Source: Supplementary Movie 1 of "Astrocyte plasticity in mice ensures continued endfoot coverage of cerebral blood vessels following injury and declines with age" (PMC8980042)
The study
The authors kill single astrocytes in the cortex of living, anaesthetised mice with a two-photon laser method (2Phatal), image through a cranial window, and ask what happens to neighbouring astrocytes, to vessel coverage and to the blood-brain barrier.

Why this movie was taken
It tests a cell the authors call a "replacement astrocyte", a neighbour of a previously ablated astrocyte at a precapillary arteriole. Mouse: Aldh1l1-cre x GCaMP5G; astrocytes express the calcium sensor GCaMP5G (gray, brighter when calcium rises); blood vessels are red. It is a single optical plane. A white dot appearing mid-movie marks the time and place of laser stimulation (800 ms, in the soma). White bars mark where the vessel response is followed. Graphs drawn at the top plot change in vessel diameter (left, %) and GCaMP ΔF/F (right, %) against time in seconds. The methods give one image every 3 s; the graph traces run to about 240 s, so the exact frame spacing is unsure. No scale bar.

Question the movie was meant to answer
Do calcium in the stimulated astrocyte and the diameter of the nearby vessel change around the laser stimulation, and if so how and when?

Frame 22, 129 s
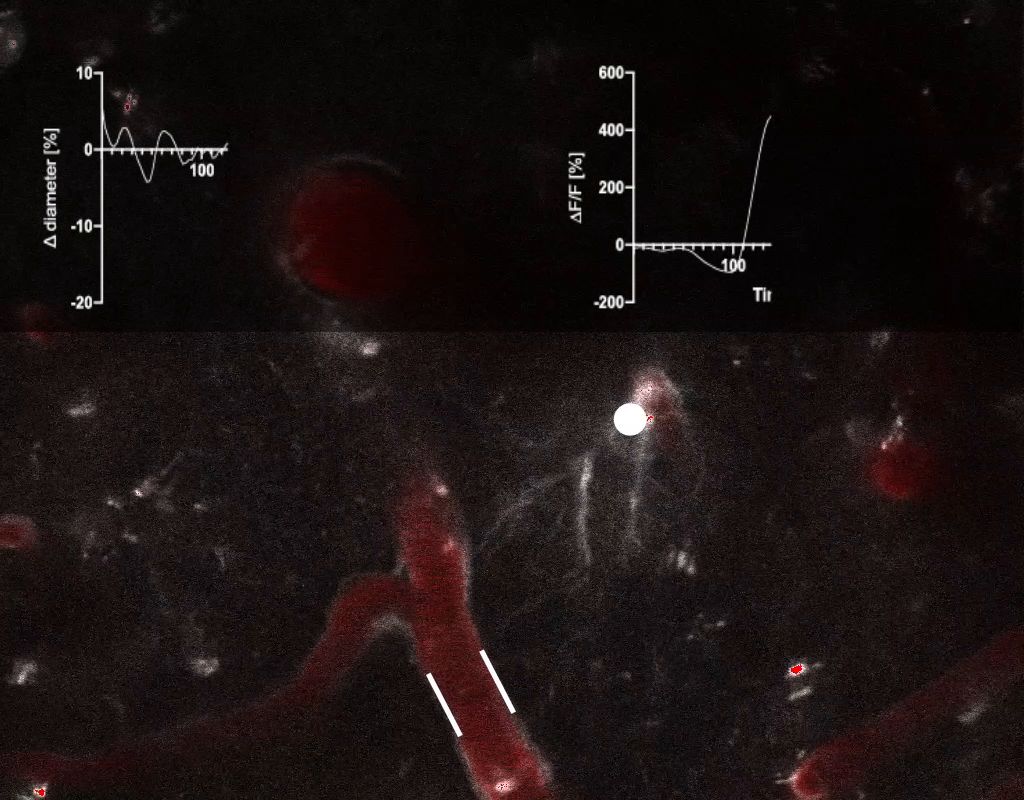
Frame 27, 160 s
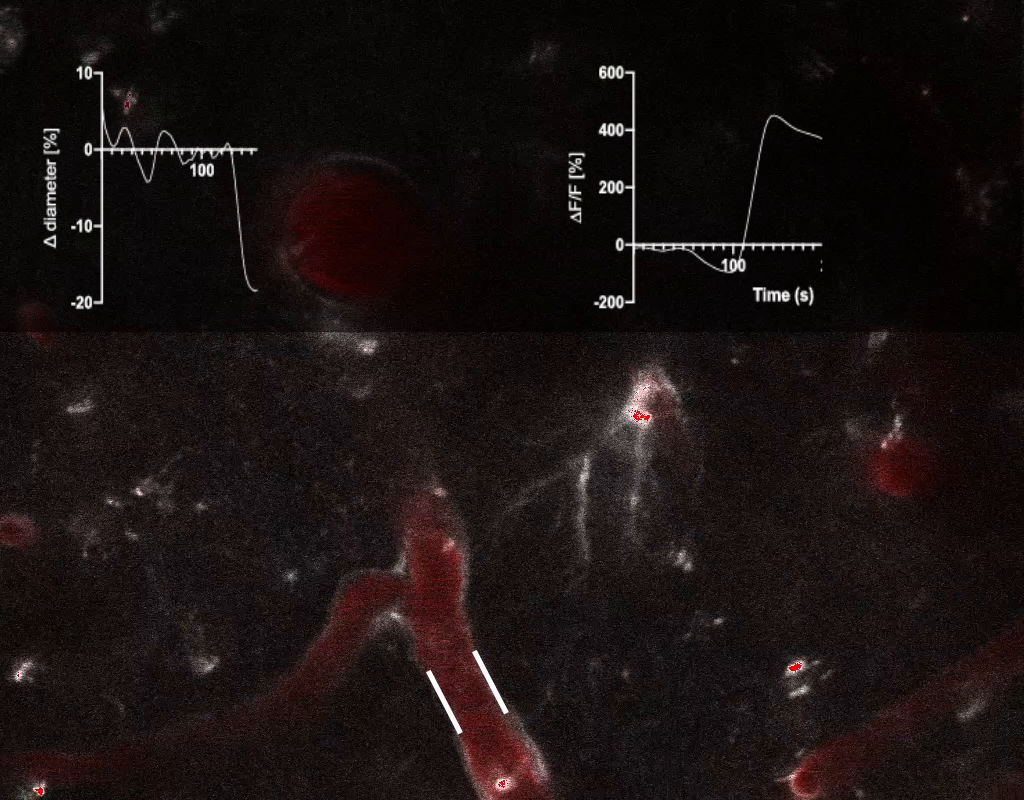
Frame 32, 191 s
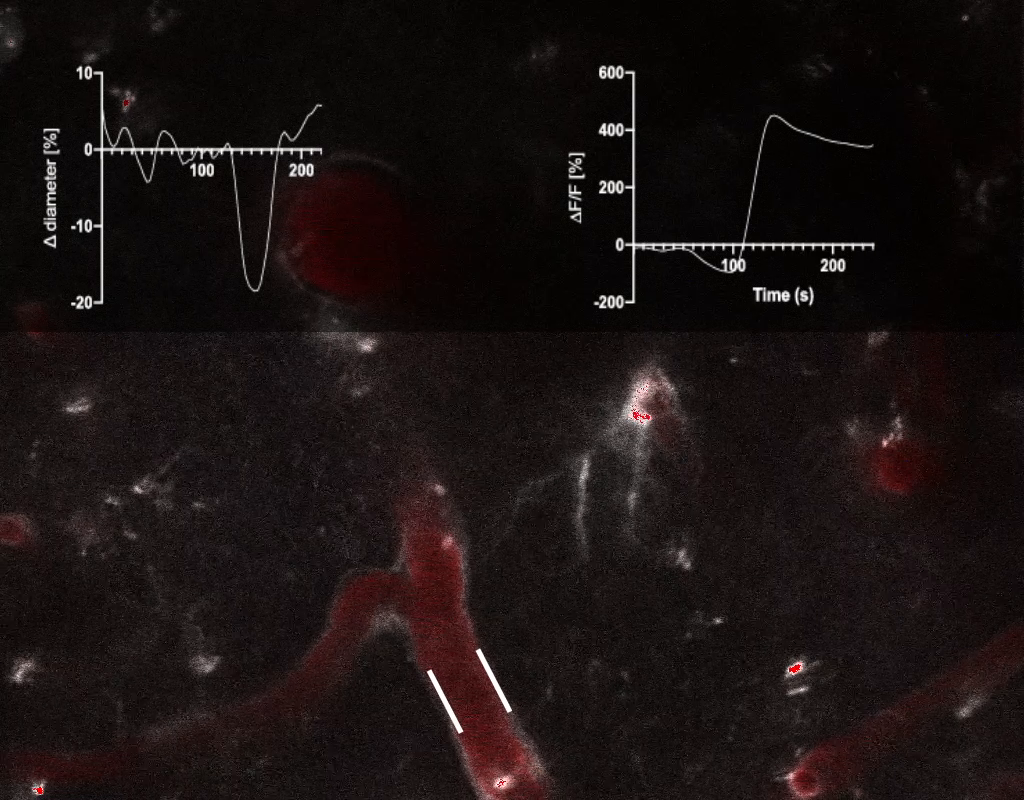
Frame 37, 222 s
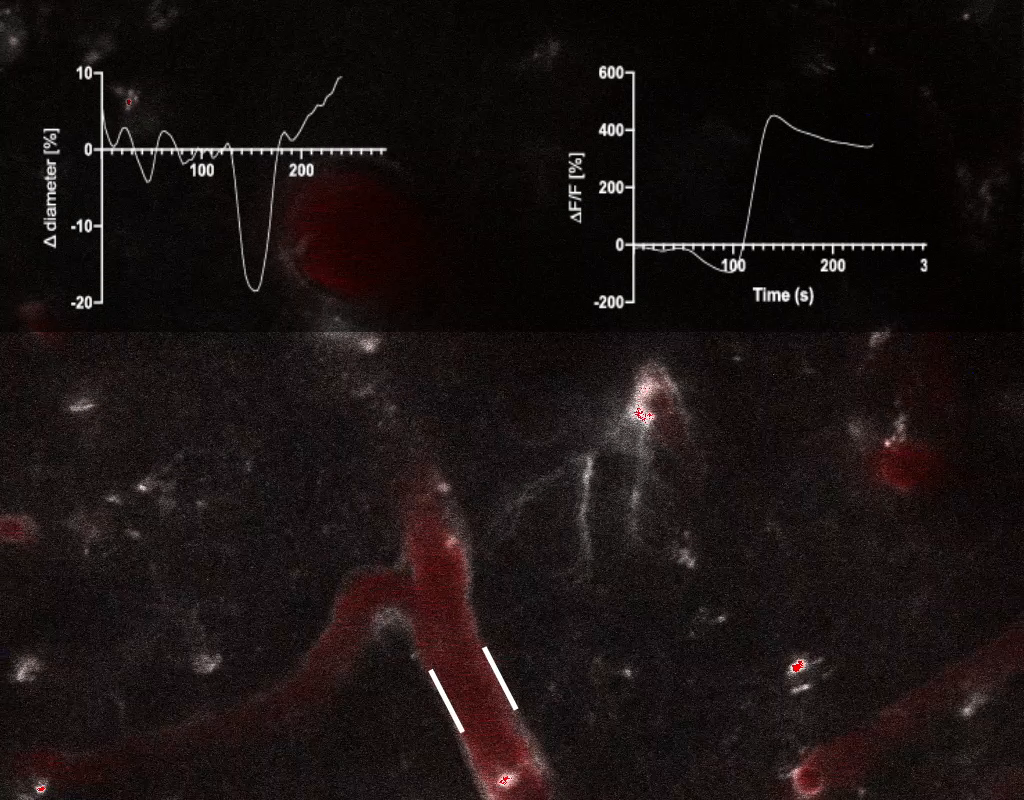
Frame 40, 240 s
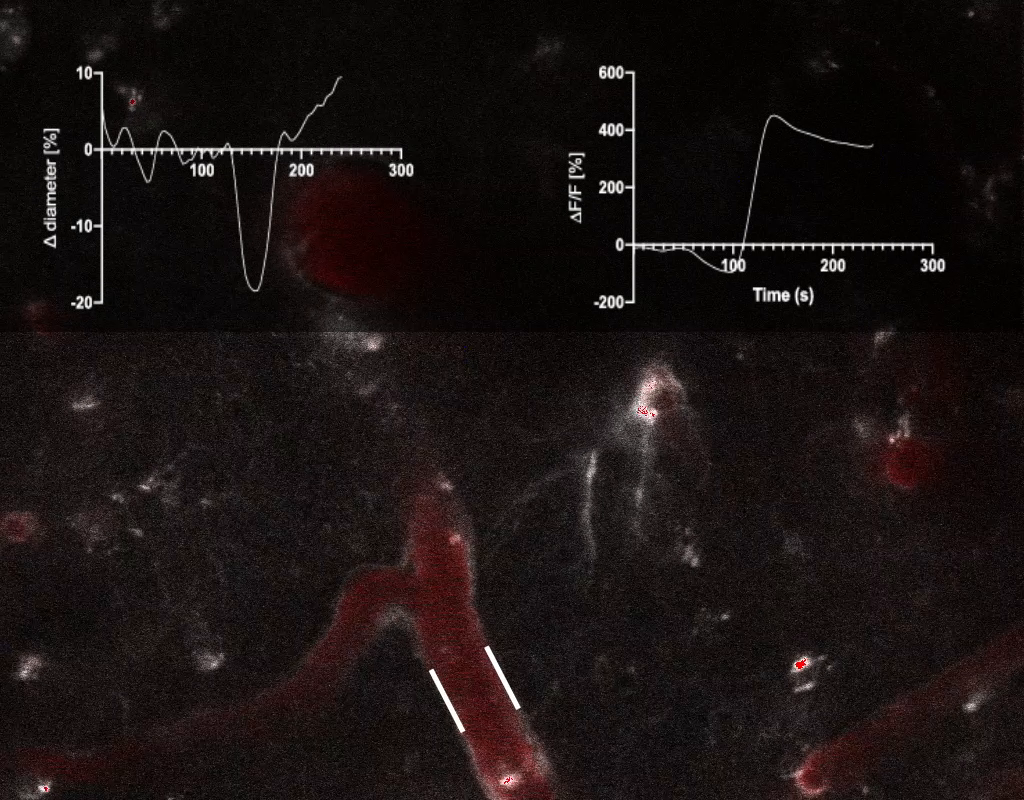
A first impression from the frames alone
Arteriole tone follows local endfoot calcium while soma calcium stays high. Seen in frames: after the dot, GCaMP5G rises in the soma, main processes and arteriole endfoot lining. The lining dims again as the lumen re-widens (about 172-191 s), while the soma and main processes stay bright to 240 s. Known from other work: endfoot calcium can release vasoactive signals, and vessel constriction can itself evoke astrocyte calcium. Inference: endfeet clear calcium independently of the soma, and soma calcium alone does not set tone. The soma signal is saturated and may be laser-altered, and the endfeet may belong to other cells.

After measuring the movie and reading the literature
Vessel-lining glow fades while cell body stays bright
After a laser hit one astrocyte, the calcium glow at three of six responding spots on a nearby arteriole's wall rose and faded within about eight frames while the hit cell stayed bright, but at only one of four places along the vessels did narrowing come and go with a nearby wall glow.

An astrocyte that had grown onto a precapillary arteriole was stimulated by laser. The first reader proposed that arteriole tone follows endfoot calcium rather than soma calcium. Part of the observation holds; the rule fails the test available here.

The main test compares each stretch of lining with the vessel beside it. At 1 of 4 positions, just below the branch, narrowing (-11.7%) came and went with a nearby lining transient. Above the branch the vessel stayed narrow after its lining faded; at the bottom it kept narrowing as the lining dimmed; the side branch did not narrow although the bright crotch borders it. In Supplementary Movie 2 the foot brightened and faded before the main narrowing, while the soma kept rising, so the rule repeats in 0 of 1. Experiments that would test cause, such as endfoot calcium buffering or repeated stimulation, are absent.

What is seen, in one event: the hit cell's main processes rose by 219-278% and remained up by 172-210% at frames 34-39; the soma stayed high but is clipped. Of seven wall regions, six rose and three of those six faded: crotch +53% then +4%, the notch opposite, and the lower right wall. The three right-hand segments facing the cell kept +16 to +20%, part of it present before stimulation. Their upper half rose at frame 22, before any narrowing. Crotch half-rise was frame 24.0, against 24.9 for narrowing just below and 23.4 for narrowing just above, so which came first differs by place. Bleed-through is unlikely, as the red-only signal fell; focus drift is real, the image match falling from 0.97 to 0.85 in one tile.

I read this as a brief wall signal at stimulation onset beside a long laser-evoked rise in the hit cell. That it is endfoot calcium is inferred. Its owner is unknown: processes across the vessel light up with the crotch, which suits a messenger reaching other astrocytes. The authors could not elicit repeated constrictions, and their non-contacting controls still plot a mean maximum change near -21% (Fig. 2p).

Fig. 2h and 2l already plot cell calcium outlasting constriction. The nearest paper opened, PMC7566700, reports endfoot calcium returning to baseline while seizure-induced constriction persists; PMC10487464 reports endfoot calcium without arteriole change. Left as new is only a wall-region sequence beside one replacement astrocyte, seen once. This is a modest case of known compartment differences.

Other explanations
These are contributors and can overlap, so they need not sum to 100%.
1. Narrowing evokes the later wall signal. For: crotch and lower right rise near narrowing; the lumen above the branch narrows at f23.4, before or with crotch and notch (24.0, 24.2). Against: facing wall rises at f22; crotch half-rise precedes narrowing just below the branch in 98% of noise draws. About 30% at crotch and lower right.
2. A messenger from the hit cell activates other astrocytes and the vessel together. For: branched processes on the far side light with the crotch at f26-29; dots near the hit cell rise; reviewers raised laser damage and ATP, and authors could not repeat constrictions. Against: negative controls without visible vessel contact had the highest calcium and a smaller vessel change. Fig. 2p nevertheless plots a mean maximum of about -21% for them, with one point near -43%, so contact is not shown to be strictly necessary. About 45%.
3. Focus or wall thickening. For: template match falls to 0.85, late negative lower-wall values, -11 to -19% red-only change at the crotch that does not recover. Against: rise before narrowing at the facing wall, rise in the larger box, match still 0.90 or better on the odd frames checked through f29. About 20% for most of the crotch signal.
4. Indicator saturation or laser injury keeps the soma high. For: clipped pixels; 7-10x imaging power. Against: unsaturated main processes stay high too, though injury could affect these as well. About 40%.

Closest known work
Nearest: PMC7566700 (passages opened): awake mice, seizures; endfoot calcium rises at the start of constriction and returns to baseline while constriction persists; arbor and endfoot time courses differ; constriction-evoked endfoot signal discussed. Same: compartment-specific timing and endfoot calcium uncoupled from tone. Differs: seizure, long constriction, no single-cell laser, no replacement astrocyte. Left as new: only the wall-region sequence beside one laser-hit replacement astrocyte, seen once.
PMC8980042 (source, passages opened): plots long cell calcium and short constriction; no endfoot trace found.
PMC7758506 (passages opened): calcium differs among soma, arbor and endfoot, with endfoot hot spots; dilation, not constriction.
PMC10487464 (passages opened): endfoot calcium raised optogenetically with no arteriole change.
PMC10106690 (review passages opened): cites Mulligan and MacVicar 2004 for astrocyte-evoked constriction; that original was not opened.

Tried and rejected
Diameter across the white bars was rejected: the bars move with the wall and delay apparent recovery until about f35 (f31 without bars). Background taken near the hit cell gave false dips at f22 and was replaced by local backgrounds. The right-hand vessel, far-background and thin-branch baselines are close to zero, so their percentages are not meaningful. Movie 2: the fixed process box appeared to fall from about +260% to about +100%, but the brightest-pixel measure stayed near +190%, so that fall is mostly movement; the same caution applies to the foot, though it falls with both measures. Movie 2's rim rose 14-21% late but moved inward, so it was not taken as calcium. Tone following the lining was tested position by position and failed at 3 of 4.

